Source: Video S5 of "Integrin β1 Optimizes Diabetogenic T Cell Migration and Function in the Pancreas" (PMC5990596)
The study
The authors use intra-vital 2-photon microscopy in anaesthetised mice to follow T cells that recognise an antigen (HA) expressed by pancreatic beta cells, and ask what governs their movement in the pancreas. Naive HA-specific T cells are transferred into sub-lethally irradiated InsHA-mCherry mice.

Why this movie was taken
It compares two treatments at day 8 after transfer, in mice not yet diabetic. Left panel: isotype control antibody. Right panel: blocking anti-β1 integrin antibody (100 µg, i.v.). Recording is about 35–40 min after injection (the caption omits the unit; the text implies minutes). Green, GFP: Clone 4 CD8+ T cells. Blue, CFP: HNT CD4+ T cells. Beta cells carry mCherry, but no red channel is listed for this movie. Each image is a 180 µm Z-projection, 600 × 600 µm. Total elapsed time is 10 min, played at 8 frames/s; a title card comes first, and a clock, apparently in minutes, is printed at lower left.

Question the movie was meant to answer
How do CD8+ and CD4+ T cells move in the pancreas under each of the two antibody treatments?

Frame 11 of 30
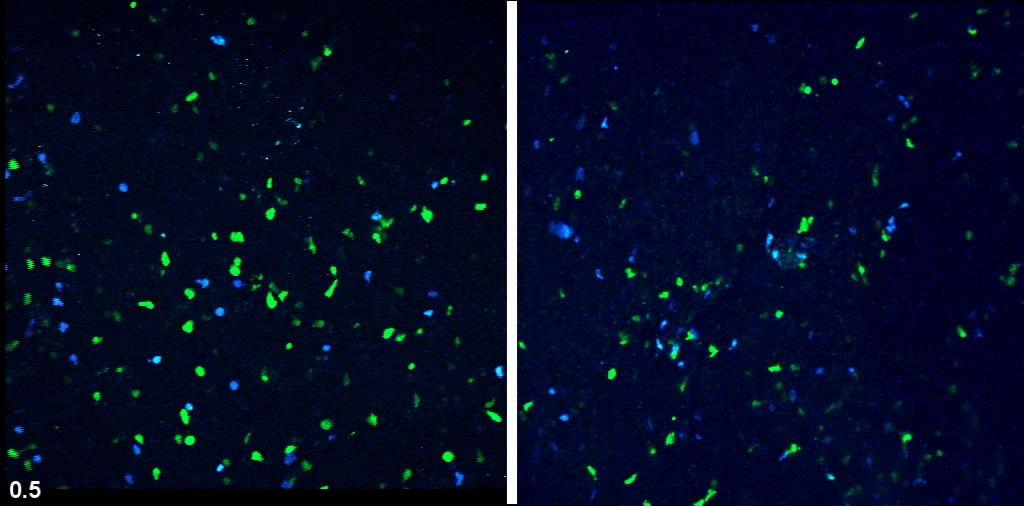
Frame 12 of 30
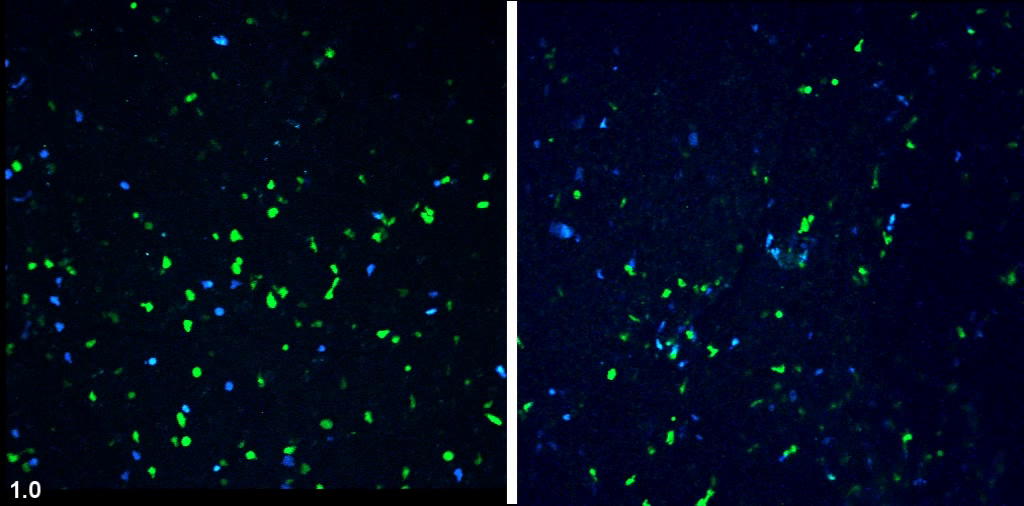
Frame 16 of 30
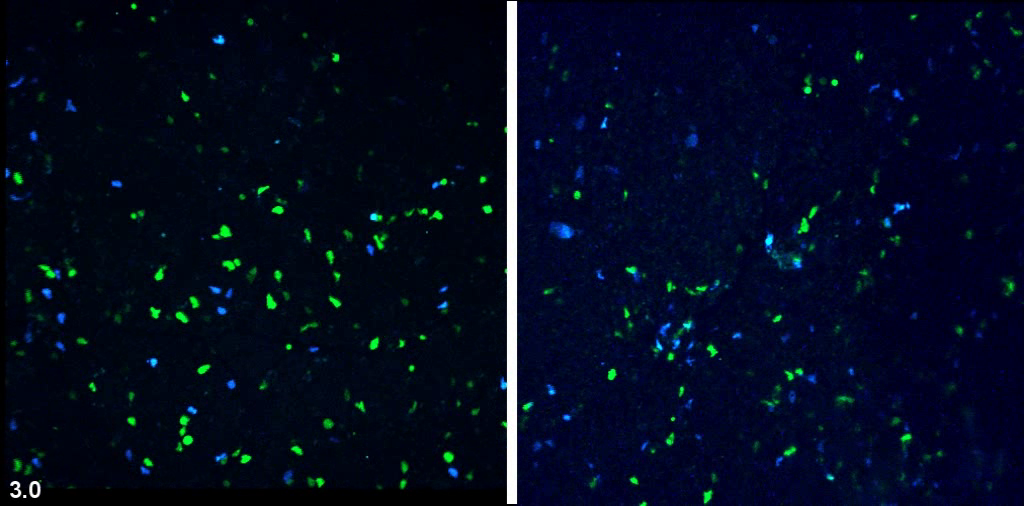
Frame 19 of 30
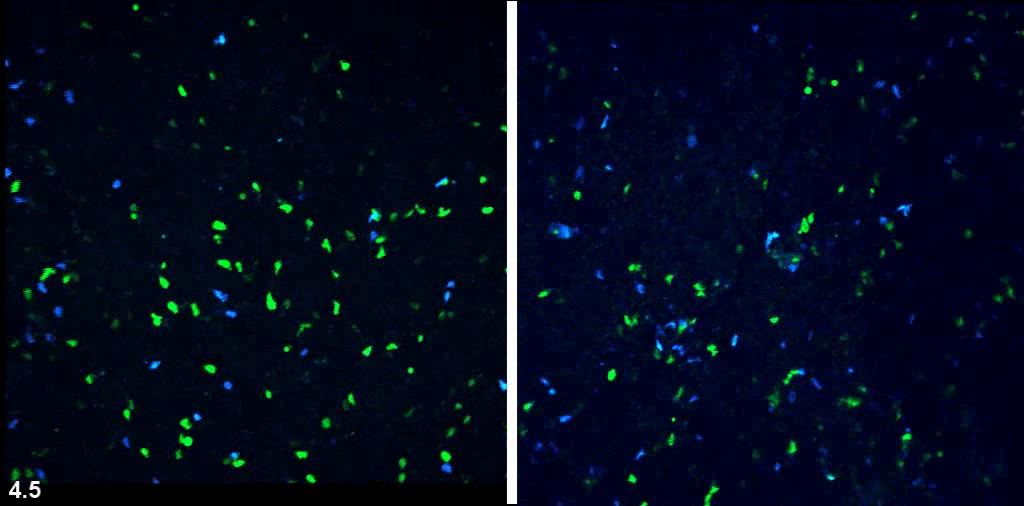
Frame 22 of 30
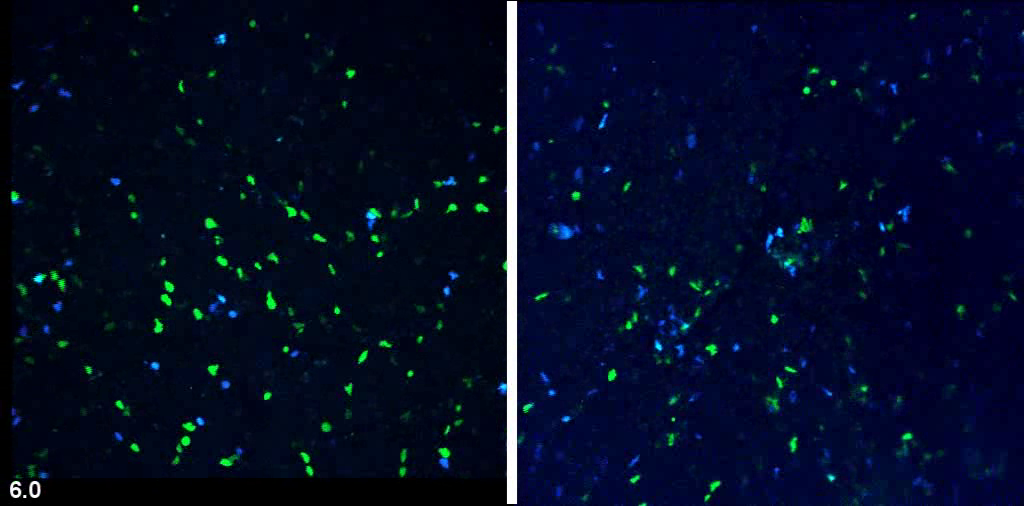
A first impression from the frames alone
An HNT cell and a Clone 4 cell stay together and travel as a pair for the whole recording. Seen: one CFP+ HNT cell lies next to one GFP+ Clone 4 cell at clock 0.5 and still touches or nearly touches it at 10.0. Both move the same way past the round Clone 4 cell below, which hardly moves. By eye the HNT cell travels roughly 35-40 µm and the Clone 4 cell roughly 20-25 µm, and the HNT cell swings from above its partner to its side. The notes follow another CD4-CD8 group and call most contacts brief, so this long, moving association is not described. Known: CD4 help is usually pictured as occurring on a presenting cell. Inference: the two may be tethered, one may follow the other, or both may crawl with an unlabelled presenting cell or along a shared track.

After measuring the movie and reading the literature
Helper and killer T cell travel side by side
In the control panel one helper T cell and one killer T cell do travel side by side for the whole recording, but a gap opens between them and it is unknown whether they are linked, share a path or met by chance.

What could not be tested comes first: the file is a 180 µm projection with no depth, no presenting-cell label and no vessel or fibre label, so the cause of this association is untested.

What is seen is one pair. In the isotype panel an HNT and a Clone 4 cell remain neighbours in 20 of 20 data frames, centres 12-17 µm apart. They appear to touch at the start and end, but a gap of 2.4-7.2 µm lies between them from clock 1.5 to 7.0. Both move down and right past a round Clone 4 cell that hardly moves: 41 and 26 µm relative to it, headings nearly identical (cosine 0.99), while the HNT cell swings from above to beside its partner. Stabilisation jitter does not create this travel, but it inflates step matching, which falls from 0.70 to 0.28 after local correction, with no clear leader.

Is it unusual? In this panel, 1 of 3 close CD4-CD8 pairs, the named one, stays and travels; shuffled displacements give at least one in 13% of trials. Substituting other moving Clone 4 tracks keeps the pair together in 6 of 37, rotated HNT tracks in 63 of 720, but other moving HNT tracks in 0 of 9. Chance is therefore possible, not proven.

Some results went against a chance reading. Across five panels 9 of 16 close moving mixed pairs stay together for five minutes against 2.9 stays expected (P=0.0025; 8 of 15, P=0.0075 without this panel). Over nine minutes the excess is weaker (4 of 9, P=0.058; P=0.15 without this panel). By eye only about two of the eight hits elsewhere resemble parallel travel, and the anti-β1 hit is a crossing. Heading agreement of mixed movers is as high at 18-30 µm as at 7-18 µm, hinting at shared direction rather than contact, but samples are small and same-colour pairs do not show it at those distances.

The best reading, about 58%, is independent crawling in the same direction by chance or on a shared unseen path. The paper shows directed motion near vessels and fibres. A hidden presenting cell is a serious rival: the same model has CD4/CD8/APC contacts in fixed tissue (PMC5778106). Direct adhesion remains possible.

The source paper measures single cells, not pairs. What is new is one live travelling mixed pair, unproven as a unit. Raw Z stacks and a CD11c or MHC II label would decide.

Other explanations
1. Unlabelled presenting cell carried or followed by both (about 17%). For: same model has CD4/CD8/APC contacts (27% of HNT, 9% of Clone 4); could fill the gap. Against: no label here; those T cell-APC contacts are linked to arrest, and this pair travels.
2. Direct CD4-CD8 adhesion or following (about 15%). For: 10 min proximity, same heading, apparent contact at start and end, pooled mixed-pair excess. Against: gap up to 7 µm mid-recording, weak step coupling after local correction, flat lead-lag curve.
3. Overlap at different depths (about 8%). For: 180 µm projection. Against: sustained parallel travel. Not testable.
4. Drift artefact of the net co-motion (about 2%): rejected by the stationary round cell and local correction.
5. One cell seen in two colours: rejected; two bodies 12-17 µm apart.

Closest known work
Nearest opened: PMC5778106 (passages). Same HNT/Clone 4 model and day-8 pancreas; three-cell CD4/CD8/APC contacts in fixed confocal slices. Left as new: one mixed pair seen travelling together in a live recording, with contact and APC unproven.
PMC5990596 (source, opened): both lineages travel along vessels and ECM; no pairs.
PMC5647329 (passages): CD8 effectors move straight along lung vasculature; one lineage, other organ.
PMC10858872 (abstract opening only): CD4, CD8 and cDC1 clusters in liver; clusters, not travelling pairs.
PMC6143661 (abstract opening only): LFA-1/ICAM-1 T cell aggregates in tumours.
No search hit described travelling CD4-CD8 pairs; only titles and abstracts were searchable.

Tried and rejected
Correction of my first submission: I had confused µm with pixels and said the search missed the named pair. It found it: (218,491) µm is (184,415) px. The "iso other" crop in a check was a wrong crop and is discarded.
Raw step correlation 0.70 as tethering evidence: jitter-inflated. Leader-follower: no clear peak. First pair count: cyan cells counted twice; replaced by a check. Anti-β1 hit: its two close moving pairs go opposite ways (cosine -0.96), crossing cells rather than a travelling pair. RGDb and RGDc: crowded or mistracked. Same-colour pairs are an unfair control at close range because touching cells merge in detection.

